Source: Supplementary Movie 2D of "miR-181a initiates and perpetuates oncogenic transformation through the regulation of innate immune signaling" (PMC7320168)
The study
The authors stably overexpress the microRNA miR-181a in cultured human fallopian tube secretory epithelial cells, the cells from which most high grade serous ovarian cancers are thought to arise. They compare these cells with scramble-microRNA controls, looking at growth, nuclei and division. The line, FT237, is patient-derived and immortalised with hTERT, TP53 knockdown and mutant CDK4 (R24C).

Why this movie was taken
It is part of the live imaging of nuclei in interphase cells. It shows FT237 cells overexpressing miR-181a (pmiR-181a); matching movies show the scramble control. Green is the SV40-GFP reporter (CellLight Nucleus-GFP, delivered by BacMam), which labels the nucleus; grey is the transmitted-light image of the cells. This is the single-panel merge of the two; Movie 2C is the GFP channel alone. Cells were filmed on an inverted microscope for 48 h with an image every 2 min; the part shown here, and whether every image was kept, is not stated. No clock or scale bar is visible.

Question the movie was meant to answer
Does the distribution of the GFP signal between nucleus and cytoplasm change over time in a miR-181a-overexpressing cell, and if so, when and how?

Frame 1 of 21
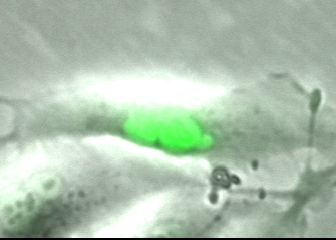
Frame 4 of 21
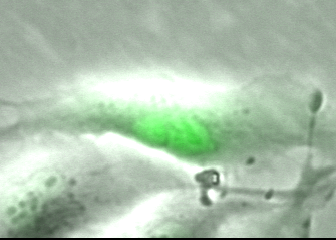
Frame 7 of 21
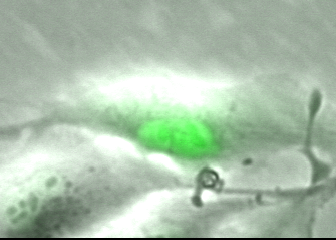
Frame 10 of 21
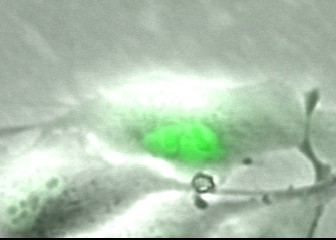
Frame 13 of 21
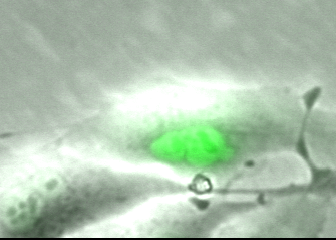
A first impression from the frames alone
The tip bulge refills late and less completely than the main nucleus. Seen: the bulge is crisp and fairly bright at frame 1, cannot be separated from the haze at frame 2, and is a diffuse shoulder by frames 4 to 10. It is a rounded but dim lobe from about frame 12, while the main nucleus approaches its starting brightness. Inference: the bulge may now connect to the nucleus through a narrow neck, be thinner, hold herniated chromatin that excludes reporter, or leak more than the main body. A compartment that lags locally would point to the repaired site. If it shared nucleoplasm freely, its ratio to the nucleus should return to the frame 1 value.

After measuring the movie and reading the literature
Nuclear tip bulge refills with the nucleus
In the one filmed cell whose nucleus bursts and reseals, the small bulge at its tip regains its green marker in step with the rest of the nucleus; it looks late because it is faint and hidden by leaked haze, although it does end up fainter and less prominent than before.

This is one cell, one rupture and one bulge. Photobleaching, z-stacks and lamin or DNA labels would be needed to test exchange, a neck or a repair site; none exists here.

The nucleus loses its green marker between frames 1 and 2, then slowly takes it back. The first reader thought the tip bulge refilled later and less fully. I measured Movie 2C, the GFP-only version of the same frames, where nothing saturates and total green is constant to about 2.5%.

By eye the description is fair: a crisp bulge, then none, then a shoulder, then a lobe. The lateness does not survive measurement. With haze on both sides subtracted, bulge over nucleus stays at 0.22-0.26 from frame 3 to 21, while the nucleus rises from 39% to 100% of its final net signal. One measurement goes the other way: subtracting only the cell-side haze, the ratio climbs from 0.15 at frame 3 to about 0.22, and its regression has a negative intercept (-10.8 +/- 2.7). I therefore built a movie with no lag by mixing the emptied frame 2 with the refilled frame 21. It shows the same climb. Real frames lie within 0.88-1.10 of it by both measures; simulated delays of two or more frames would have cut the bulge to 0.3-0.5 at frame 4, where it is 0.98-1.00. One frame of delay is only weakly disfavoured, and frames 7-10 sit 5-12% low, within positioning error.

'Less completely' is right. At frame 21 the net ratio is 23% below frame 1, though the raw ratio is only 4% below. It does not recover at any point. The bulge also sticks out less, about 7.5 instead of 11 pixels; from frame 6 this exceeds what haze can do, but earlier it cannot be timed. That the bulge shortened, thinned or merged into a rounder lobe is inference; tilt, reporter exclusion or a small leak remain possible.

The scramble control cell neither ruptures nor has a bulge, so repetition is not testable. The paper shows what appears to be this cell in Fig. 3b and counts ruptures; I found no analysis of the bulge in the searched text, Figs. 3, 4 and 7, or the supplements offered. The nearest opened paper, PMC12669966, describes leak and re-enrichment in blebbed nuclei, citing about 10 minutes. What is left is an ordinary result: in this cell the bulge refills as part of the nucleus, so the recovery needs no special barrier.

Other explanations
1. Slow exchange through a narrow neck. Needs a low bulge at f4-f6 that catches up. Observed 1.00/0.98 and 0.94/0.91 of the null; a 2-frame lag predicts 0.50/0.30 and 0.81/0.75. One frame or less remains possible. 8%.
2. Standing leak at the bulge. Predicts a local deficit; the f1-f21 step is compatible. Against: overall haze falls throughout (42 to 21). Untested directly. 8%.
3. Reporter excluded by herniated chromatin or repair material. Would give a constant lower ratio, as seen. No label; untested. 15% as cause of the step.
4. Focus or tilt. Whole-nucleus defocus at f21 is opposed by sharper edges; frames 2-6 are softer than f1, so focus or haze may contribute there. Blurring f1 reaches a ratio of 0.26 only at sigma 4 px. Local tilt not excluded, 20% as cause of the step.
5. Bleaching, saturation, scaling. 2C is unsaturated with constant total green. The 2D merge has 6,000-11,000 clipped green pixels, so it was not used for ratios. Under 3%.

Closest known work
Nearest opened: PMC12669966 (passages). NLS-GFP of blebbed nuclei at 2-min intervals; states that NLS-GFP spills and is re-enriched after healing in about 10 min (citing earlier work), and scores bleb-to-body ratios of lamins, emerin and cGAS after rupture. Same: leak and refill of a blebbed nucleus. Differs: no bleb/body GFP time course in the passages read.
PMC13761373 (passages opened): blebs form first, rupture repeatedly, persist to mitosis or are reabsorbed. Same: a bleb before and after rupture. Differs: no refill ratio in the passages read.
PMC11883270 (abstract only): bleb DNA density about half the body's; different label.
PMC9617480 (abstract only): lamin C gathers at rupture sites.
Left as new: only a one-cell measurement that the bulge refills in proportion, which is the ordinary expectation. Vargas 2012 and similar older papers did not come up in search and were not read.

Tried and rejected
Green-minus-grey in the merge: background shifts and clipping, replaced by 2C. Two-ellipse plus disc fit: failed at f2-3, model dependent; from f6 bulge/lobe 0.69-0.81 against 1.06 at f1 (f5 gave 1.02), no rise. Left/right lobe ratio 0.78 (f1), 0.96 (f2), 0.81 (f21): could mean loss nearer the bulge side, but haze dominates early; no claim. Flank angles 26-46 degrees keep the f1-f21 drop. My first version said the protrusion fell from frame 2 on, called the haze 42-48% of peak, and mislabelled a regression range; all corrected after a check and a re-reading of checks.

